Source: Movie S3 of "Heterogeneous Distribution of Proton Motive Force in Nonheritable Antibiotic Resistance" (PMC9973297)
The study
The authors expose growing Escherichia coli to two antibiotics in sequence, rifampicin (blocks transcription) and then ampicillin (blocks cell wall synthesis), and use motility, which is powered by the proton motive force, to probe the energy state of the cells. Most of the work uses strain RP437.

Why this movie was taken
To examine the same sequential treatment in another wild-type strain, AW405. Cells grown to OD600 0.8 at 33°C received rifampicin (100 µg/mL) for 30 min, then ampicillin (100 µg/mL) for 3 h. In the paper's motility assay, samples are taken without removing ampicillin, diluted in tryptone broth and viewed between two glass surfaces with a 20x phase objective. Single greyscale panel, no fluorescent marker; no labels, clock or scale bar are visible in the frames supplied. There are 401 frames. The methods give 45 frames per second for motility videos, but it is not stated that this file keeps that rate. Pixel size is not given.

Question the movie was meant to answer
What is the motility state of AW405 cells after this treatment, and does it differ from cell to cell?

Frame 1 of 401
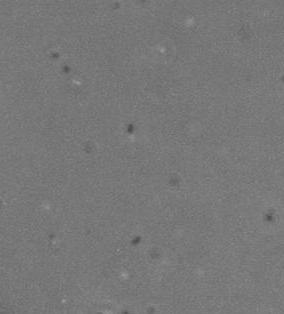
These are E. coli AW405 cells suspended in a thin layer of liquid, survivors or remnants of rifampicin followed by ampicillin. A healthy cell swims with several flagella, each a helical filament turned by a motor in the envelope. Protons flowing inward through the MotA/MotB stators drive the motor, and in E. coli its speed is known to rise with the proton motive force. Counterclockwise rotation bundles the filaments for a run; clockwise switching causes a tumble. Rifampicin stops RNA polymerase, so little new motor protein can be made, but flagella already built can keep turning while the membrane stays energised. Ampicillin chiefly kills cells that are building wall, so arrested cells are expected to escape much of its lysis. Swimming therefore reports energy, although a still cell might instead lack working flagella.

At this moment, scattered cells remain as discrete bodies, and the sharpest are short rods with no obvious long filaments or swollen forms. That fits intact, growth-arrested cells, though phase contrast here cannot prove viability. Fainter, ringed or bright bodies are probably cells above or below focus, though image processing could contribute to the bright ones. One frame cannot separate swimming from Brownian drift; the coming displacements must show whether cells differ.

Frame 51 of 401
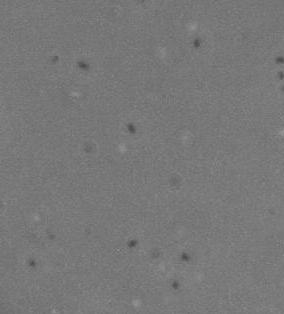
The population splits clearly: several AW405 cells swim while neighbours stay put. The cell that began near the bright rod at upper left sweeps away in a long arc and leaves the field, and others follow comparable curved tracks, one passing a stationary rod without stopping. They cover several body lengths between successive samples, too far for Brownian motion, and in diverging directions that bulk flow cannot produce. Their motors must therefore still be turning on a proton motive force, after transcription block and hours in ampicillin.

The arcs bend the same way, as expected where a counter-rotating body and flagellar bundle drag against a nearby glass surface. No sharp reorientation is obvious in these tracks, though brief tumbles could be missed.

The central rod stays in place but its axis swings in bursts, often by tens of degrees from one frame to the next, with a pause of about 20 frames in between. The other sharp resting rod typically turns only about 5° per frame, so the central rod is probably tethered by a flagellum whose motor works but stalls at times. Blurred cells remain or drift slightly; they may be de-energised, stuck to glass or lacking working flagella, and stillness alone cannot tell. One mover near the field's edge advances at about 30% of the fastest pace with abrupt turns, hinting at graded motility.

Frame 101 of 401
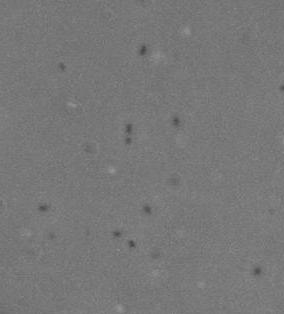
The swimmers hold their propulsion throughout this interval, so their motors are still supplied with enough proton motive force for sustained runs. One cell crosses from the upper right to the lower left in a smooth arc, and another traces much of a loop near the lower right. Resolved paths bend in the same clockwise sense, the signature expected of cells running along one glass face. The absence of obvious sharp turns suggests mainly counterclockwise rotation, though sampling could miss short tumbles.

Speed differs too: a looping cell near the bottom covers roughly two-thirds the distance of the fastest. Lower proton motive force, fewer working flagella or greater drag near the glass could explain this.

The central rod keeps turning in place by tens of degrees per frame, while the other resting rod turns by only a few degrees, which again favours a tethered cell with a working motor; the close pair is a swimmer passing it, not division. Several bright bodies creep together down and leftward, so there is slow bulk flow, but it is far too slow to explain the swimming. These bodies appear free yet carried passively.

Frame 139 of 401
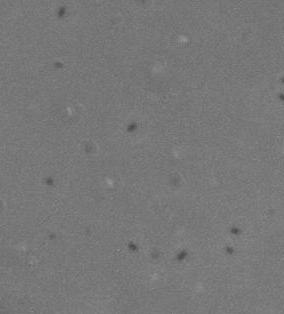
Most of the sharply focused AW405 cells keep swimming, so their motors still draw on a maintained proton motive force. The cell from the upper middle sweeps down, left and then up past a stationary rod. Another runs off toward the upper right, while a new swimmer enters from the bottom. All bend clockwise, as expected for runs along the same glass face. The cell that was passing the central rod goes on alone in a wide arc, confirming that the pair was an encounter. It covers about 70% of the fastest cells' distance per step, so speed remains graded.

Two swimmers meet at lower right and separate, both still moving; their identities are uncertain at contact. No clear tumble appears, but if the file runs at 45 frames per second this interval lasts under a second, making that weak evidence for motor bias.

The central rod's axis swings by roughly 50° between neighbouring frames without the cell travelling, about eight times more than the other resting rod. Brownian turning would act on both, so a working motor on a tethered flagellum explains it better; the swings are too large between frames to read a direction. Bright bodies only drift downward. A few faint dark cells hold position, while the ringed dark spots stay so exactly fixed that they may be dirt in the optics.

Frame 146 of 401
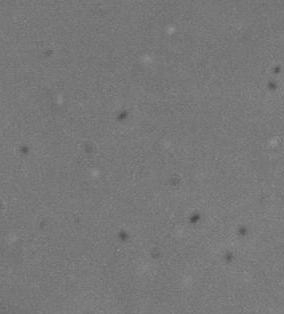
The swimmers keep running on a sustained proton motive force, but part of this interval's displacement is not biology. Just before the current frame, the central rod, resting cells and drifting bright bodies all jump together by about one to two body lengths, almost certainly because the slide moved. Without that jump, one swimmer still runs toward the upper right, another toward the upper left, and the lower-right pair separates downward. The pair and the left-hand cell cover about two-thirds of the fastest swimmer's distance, so graded motility persists.

The ringed dark bodies did not shift with the slide, so they are probably dirt in the optics and should not count as non-motile. The faint dark cells did move with it, so they are part of the sample.

The central rod keeps changing orientation by tens of degrees between neighbouring frames while the other resting rod turns by about 5°. That contrast holds whatever the frame rate, so it is probably a tethered cell with a working motor, energised although it goes nowhere.

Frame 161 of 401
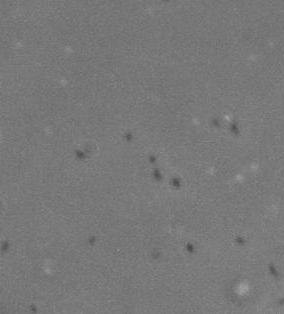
The swimmers are still running on their proton motive force for the first third of this interval. One heads up and right, another climbs near the left edge and the lower-right pair keeps descending, while two dark rods barely travel. Then every cell, including those slow rods, smears into parallel streaks and leaves together. Flow would be expected to spare cells attached to glass, so the slide was almost certainly moved to a new area. The ringed dark spots stay fixed throughout, strongly supporting dirt in the optics.

The current cells are therefore a fresh sample of the same treated AW405 population, not the earlier individuals rearranged; the central rod can no longer be followed. About a dozen dark, compact bodies are present, without obvious filaments, so intact-looking cells are not confined to one area. The large bright body is probably a cell or debris out of focus, though a swollen cell cannot be excluded. Their motility cannot yet be judged: the next displacements will test whether this area shows the same mixture.

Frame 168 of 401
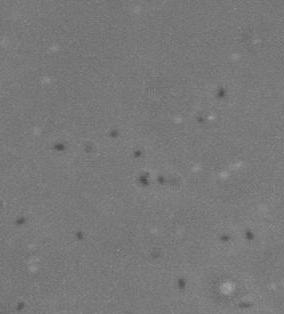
The fresh area shows the same split: some treated AW405 cells are energised enough to swim while neighbours go nowhere. Late in the interval the slide shifts sideways by one to two body lengths, carrying cells and bright bodies together, so I judge motion relative to them. About five of some thirteen dark cells still travel well. Four cover roughly three body lengths or more in different directions: up past the bright-spotted pair, away from the left edge, down from the lower middle and up from the right edge. A fifth, near the bottom right, manages only about 60% of that. The left-edge swimmer again bends clockwise, as expected near the same glass face.

The lower rod of the central cluster swings its axis widely and slips about one body length down past its neighbours, so it may be a weakly propelled cell, though a loose attachment is possible. The rod at left also changes its axis from frame to frame while moving about half a body length, which could be rotation about an anchor. The others hold position, but this interval is too short to call them de-energised; stuck cells or cells without working flagella would look the same.

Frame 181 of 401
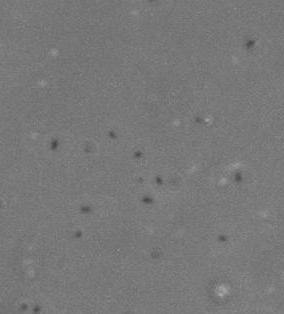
The AW405 population still mixes cells with well-powered flagella and cells that go nowhere, and this interval makes a weaker state between them clear. Three swimmers cover similar distances along smooth paths: two climb on the right-hand side, one turning away rightward, while the left-edge cell crosses toward the middle. Two others swim out through the lower edge and a newcomer enters near the lower left.

The lower central rod leaves the cluster, so it is not tethered. It advances at only about a third of the swimmers' net distance while its axis swings widely, suggesting a poorly formed flagellar bundle, few working motors or a low proton motive force.

The rod at left turns steadily while its centre makes only a small loop, a better candidate for a tethered, energised cell. Roughly half a dozen others hold position while bright bodies creep down and left. Some are probably stuck to or slowed near glass, so their energy state remains unresolved.

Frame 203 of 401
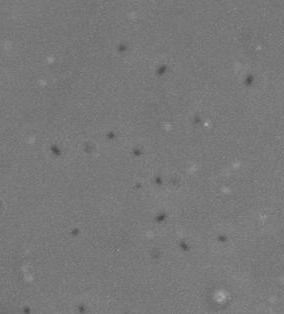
The treated AW405 cells now show three levels of motor output side by side, and nothing in this interval suggests the energised ones are running down. Three swimmers keep similar fast speeds: one climbs the right side, the former left-edge cell passes beneath the weak rod, and a newcomer descends from the top. A second newcomer and the lower-left cell manage about 60% of that; the latter arches up and back to the bottom edge. All the clear bends are clockwise, as expected near the same glass face.

The left rod now makes a strong case for tethering: it sweeps a small closed loop in roughly 16 frames, two to three turns per second if 45 frames per second holds. Its motor therefore appears powered though the cell goes nowhere. The weak rod still wobbles forward at about a quarter of the fast swimmers' net rate, so its poor propulsion persists.

Several other cells scarcely move, and their energy state remains undecided.

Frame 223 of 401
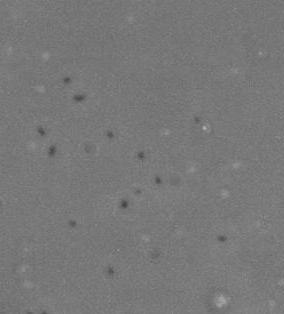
The treated AW405 cells keep their graded motor output, with no sign of run-down. Two fast swimmers leave, one past the upper right edge and one past the large bright body. Newcomers from the left and bottom edges match their pace, so well-energised cells keep turning up. The pair from the top bends leftward on neighbouring arcs, the smaller-looking cell covering about three-quarters of its companion's distance. Clear turns remain clockwise.

The weak rod improves: its axis still swings, but it now follows a leftward and upward arc at nearly half the fast swimmers' rate. Its propulsion therefore fluctuates, perhaps through intermittent flagellar bundling, so its slowness need not mean a fixed low proton motive force.

The tethered candidate at left closes another loop in about the same 16–17 frames and the same sense, implying steady motor torque. Four or five cells barely move, and one at lower left creeps about a body length, either weak swimming or Brownian drift.

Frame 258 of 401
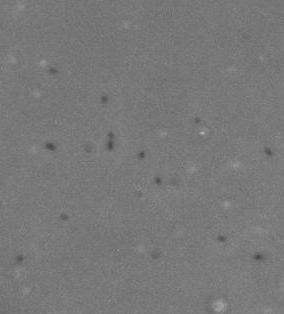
The treated AW405 population is still energised and still mixed, with no run-down. The fastest cells cross much of the field: one climbs from the lower middle past the weak rod, another sweeps in from the top and turns leftward. Two newcomers enter from the right. Clear bends remain clockwise. Of the upper-left pair, the smaller-looking cell slows to about half its companion's pace before the companion leaves, so its propulsion has probably weakened or its drag increased.

Near the lower left a swimmer rises through the bottom edge, arches clockwise and leaves again, on nearly the same arc and at the same pace, about 60% of the fastest, as the cell that arched there some 44 frames earlier. It may be the same cell circling along the glass with steady thrust, though it is out of view between passes.

The weak rod keeps wandering upward at roughly 40% of the fast swimmers' path speed, so its partial recovery holds. It now lies end to end with a resting cell, an encounter and not division. The tethered candidate keeps turning in place after a swimmer passes over it.

Four or five cells stay put. The lower-left creeper advances another body length, leftward and slightly upward, while bright bodies drift mainly downward. That persistence favours weak swimming over passive drift, though Brownian motion or flow at another depth is not excluded.

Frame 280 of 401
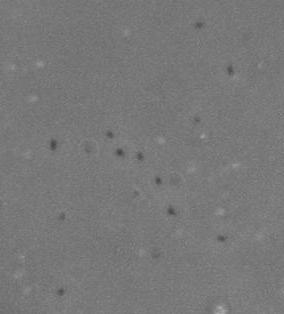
The treated AW405 cells still hold their graded motor output, with no general run-down. Three swimmers persist throughout: one climbs and bends rightward near the top, while the two from the right edge cover roughly three-quarters to four-fifths of its path. The one now at upper right slows over the last few frames, perhaps from added drag or changing bundle thrust. Two cells leave past the left edge. At the bottom edge a cell rises for a third time at the same place, at about half the fastest pace and about 46 frames after the previous arch began, which strengthens the case for one cell circling along the glass. Clear bends remain clockwise.

The weak rod stalls and pivots against the resting cell, then separates down and rightward at about a quarter of the fastest pace. Contact probably hindered its already unsteady propulsion; its neighbour stays put, supporting an encounter.

The tethered candidate completes another similar loop, so its torque remains steady. The lower-left creeper moves less than a body length, leftward like nearby bright bodies, which weakens my weak-swimming reading in favour of passive drift.

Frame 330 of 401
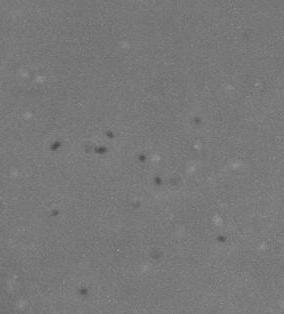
The fast AW405 cells leave the field under power, so the emptier view reflects departures and not run-down. The longest-followed swimmer passes a resting rod and then the weak rod, keeps nearly constant speed and bends clockwise out through the top. The cell that slowed earlier leaves at about 85% of that pace, so its slowing was temporary.

Near the bottom, the arching cell, at roughly 60% of top speed, exits, and about 16 frames later one re-enters at the usual place and pace on another clockwise arc. The interval since the last entry is again a little over 40 frames, so this is probably the same cell on a fourth lap, its motors giving steady thrust.

The weak rod still averages about 30% of top speed but turns counterclockwise, right to up to left, which suggests unsteady thrust from a poor bundle. The tethered candidate keeps its rhythm.

Four or five resting cells hold position even as others brush past, so they are probably stuck. The lower-left creeper moves left and upward while bright bodies drift downward, which weakens my passive-drift reading; weak swimming or Brownian motion remain possible.

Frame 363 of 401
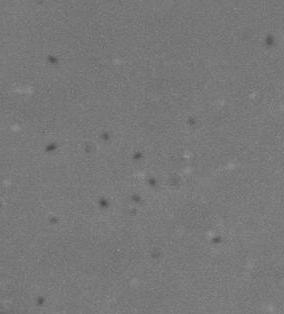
New swimmers arrive with fully powered motors, so the treated AW405 cells still show no run-down. One enters from the right edge at the usual fast pace, passes just beneath a resting rod without moving it, and bends clockwise from leftward to upward. Two others enter from the left and top at roughly three-quarters of that speed.

The arching bottom-edge cell leaves, and a little under 20 frames later one enters at the same left-hand point as before, heading up. Earlier passes kept the same left-hand entry, right-hand exit and 42–46-frame rhythm, so a single cell is very probably circling clockwise along the glass, on a loop about four body lengths across, with little change in thrust.

The weak rod zigzags downward at about 30% of fast speed. It has thus continued its counterclockwise turn, so opposite motor rotation or a different nearby surface now competes with poor bundling as an explanation. The tethered candidate completes two more loops in the same rhythm.

Resting cells shift together only when the slide nudges at the end. The lower-left creeper has reversed to rightward and down, so Brownian wandering now seems likelier than weak swimming.

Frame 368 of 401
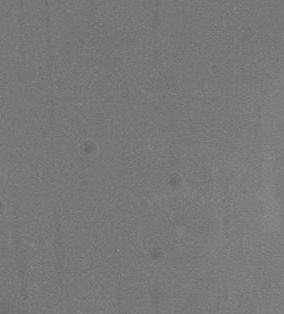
The treated AW405 cells have not lysed or lost power here; they leave view because the slide is being moved again. In the last resolvable moment, resting rods, bright bodies and the tethered candidate shift together by about a body length up and leftward. Against that common shift, several swimmers still advance: the upper-right cell downward, the returned bottom-edge cell upward, and one near the central group up and leftward. Their motors were therefore still running on the proton motive force when tracking ended.

Every cell, moving or resting, then fades within about two frames, whereas lysis would be expected to strike cells at different times and leave pale ghosts in place. Only the ringed spots persist unmoved, again fitting dirt in the optics. Faint vertical streaks suggest cells smeared by fast travel, though defocus or a sparse area may contribute. Motility cannot be judged until the slide settles, so the weak rod, tethered candidate and creeper remain unresolved.

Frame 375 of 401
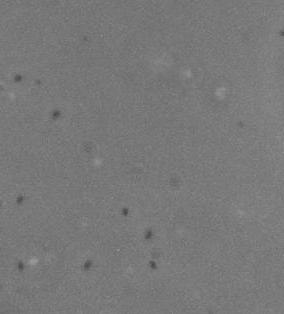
A third area of the slide again holds AW405 cells with working motors beside cells that go nowhere, so the mixed state belongs to the treated population and not to one patch. The faint streaks shortened into discrete cells as the slide settled, confirming smearing by travel and making defocus or a sparse area unnecessary explanations.

The slide then jumps once more, carrying everything up by two to three body lengths. Relative to resting cells and bright bodies, about six of ten sharp dark cells still advance in diverging directions: two upward on the left, three down and leftward, one toward the right edge. They cover roughly one and a half to two body lengths in four frames, too directed for drift, so a proton motive force still powers them. At lower left, one cell of a close pair swims out while its partner stays.

The other four barely move, but so brief a view cannot separate stuck from de-energised cells. The earlier weak rod, tethered candidate and creeper are lost to view.

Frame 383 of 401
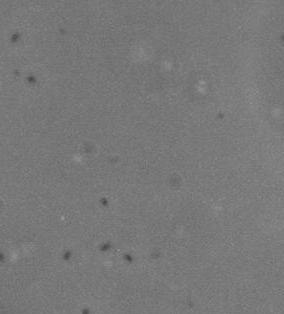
The treated AW405 cells in this third area still divide into powered swimmers and cells that go nowhere. Another slide jump carries resting rods and bright bodies about two body lengths, mainly leftward, so I measure motility against the resting cells.

Two swimmers at upper left climb and one near the bottom runs down and leftward. All three bend clockwise, so the sense seen in the first two areas recurs here, as expected for runs along the same glass face. They cover roughly three to four body lengths in eight frames, with the slowest at about 70% of the fastest. That extends the earlier brief displacements into sustained runs, evidence of a maintained proton motive force with graded output. A fourth swimmer leaves past the left edge.

Three sharp dark rods and several fainter ones simply follow the slide. A fourth sharp rod changes orientation but creeps less than half a body length, compatible with Brownian motion or weak thrust. Their energy state remains unresolved.

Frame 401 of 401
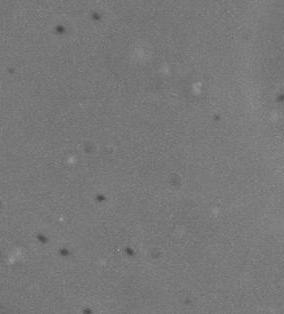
The treated AW405 cells end the movie still divided, with powered swimmers among cells that hardly travel and no run-down of the group. The leading upper-left swimmer keeps a steady pace, bending clockwise from up to rightward and then slightly down, so its motors still receive enough proton motive force. Its follower covers about 70% of that distance and seems to slow as it overlaps a faint resting cell, perhaps from added drag.

The lower swimmer runs leftward into a resting rod, and the two separate two body lengths apart. One continues up and left at nearly the same pace, so the swimmer probably passed over, although identities are lost at contact. The remaining rod lies at a new angle, but other resting rods also turn untouched, so Brownian rotation or weak motors could explain it.

Overall, motility survives rifampicin then ampicillin in many AW405 cells but varies between them. Stillness alone cannot establish energy loss.

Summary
Flagellar motors in these AW405 cells draw on protons flowing in through the membrane, so a swimming cell must still hold a proton motive force. Existing flagella can keep working after rifampicin blocks transcription, and growth arrest probably limits ampicillin lysis, since ampicillin kills in proportion to growth rate (PMC10167475). The movie samples three slide areas: frames 1 to about 152, about 161 to 364, and about 370 to 401. It lasts about 9 s if the file runs at 45 frames per second, and samples treated cells without following the treatment. At that rate the fastest cells would cover about 20 apparent body lengths per second, brisk beside the 18–30 µm/s reported for E. coli RP437 (PMC8062133), so the true rate may be lower.

In every area, short intact-looking rods swam in smooth clockwise arcs among cells that hardly travelled. One cell probably circled through the bottom of the second area five times, about every 44 frames, at steady pace. A weak rod there wobbled along at a quarter to nearly half of top speed, and a similarly slow, erratic mover crossed part of the first area. Two non-travelling rods rotated in place as if tethered, one in each of these areas. No lysis or general run-down appeared. Sudden joint shifts, and the disappearance near frame 368, came from slide movement.

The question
Many treated AW405 cells still swim, and motility differs between cells: fast swimmers, swimmers at roughly 50–80% of top speed, weak wobblers, rotating rods and non-travellers. About five of thirteen sharp cells travelled well near frame 168 and about six of ten near frame 375, rough counts from brief views. Frames 1–152, 161–364 and 370–401 show the mixture in separate areas. The paper's companion movie of strain SDB260 after the same treatment also mixes swimmers with resting cells.

The movie answers clearly that motility persists and varies, but only partly what this means for energy. Swimming shows a working proton motive force; stillness may mean de-energised, stuck or lacking working flagella. Without an untreated or rifampicin-only comparison, or a viability test, it cannot show what treatment changed or which cells survive.

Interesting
First, the sustained swimmers tracked all curved clockwise and none made an abrupt turn, over about 1,570 cell-frames, or some 35 cell-seconds at 45 frames per second. Near still glass E. coli has been reported to tumble about 0.5 times per second (PMC5082759), so more than a dozen tumbles might have been expected. Chemotaxis signalling or low energy might bias motors counterclockwise, but the glass may also suppress tumbles. Confidence is high that tumbles are few, low for the cause. Three-dimensional tracking away from glass and tethered-cell switching counts, before and after each drug, would test this.

Second, the weak rod's speed fluctuated while its axis swung, and it turned counterclockwise against its neighbours between about frames 280 and 363. Poor bundling, few flagella, opposite rotation or another nearby surface could explain this. Confidence is high for the motion, low for the cause. Labelling flagella and measuring membrane potential in the same cell would separate these.

Third, rods that go nowhere can still be energised. In the second area one looped every 16–17 frames, roughly 2.7 turns per second at 45 frames per second, for over 11 turns. In the first, the central rod's axis swung by tens of degrees per frame, with a pause at frames 26–45, while a resting neighbour turned only about 5° per frame. Both are probably tethered, so counting swimmers may underestimate energised cells. Confidence is moderate; an uncoupler such as CCCP should stop them, and a potential-sensitive dye could classify still cells.

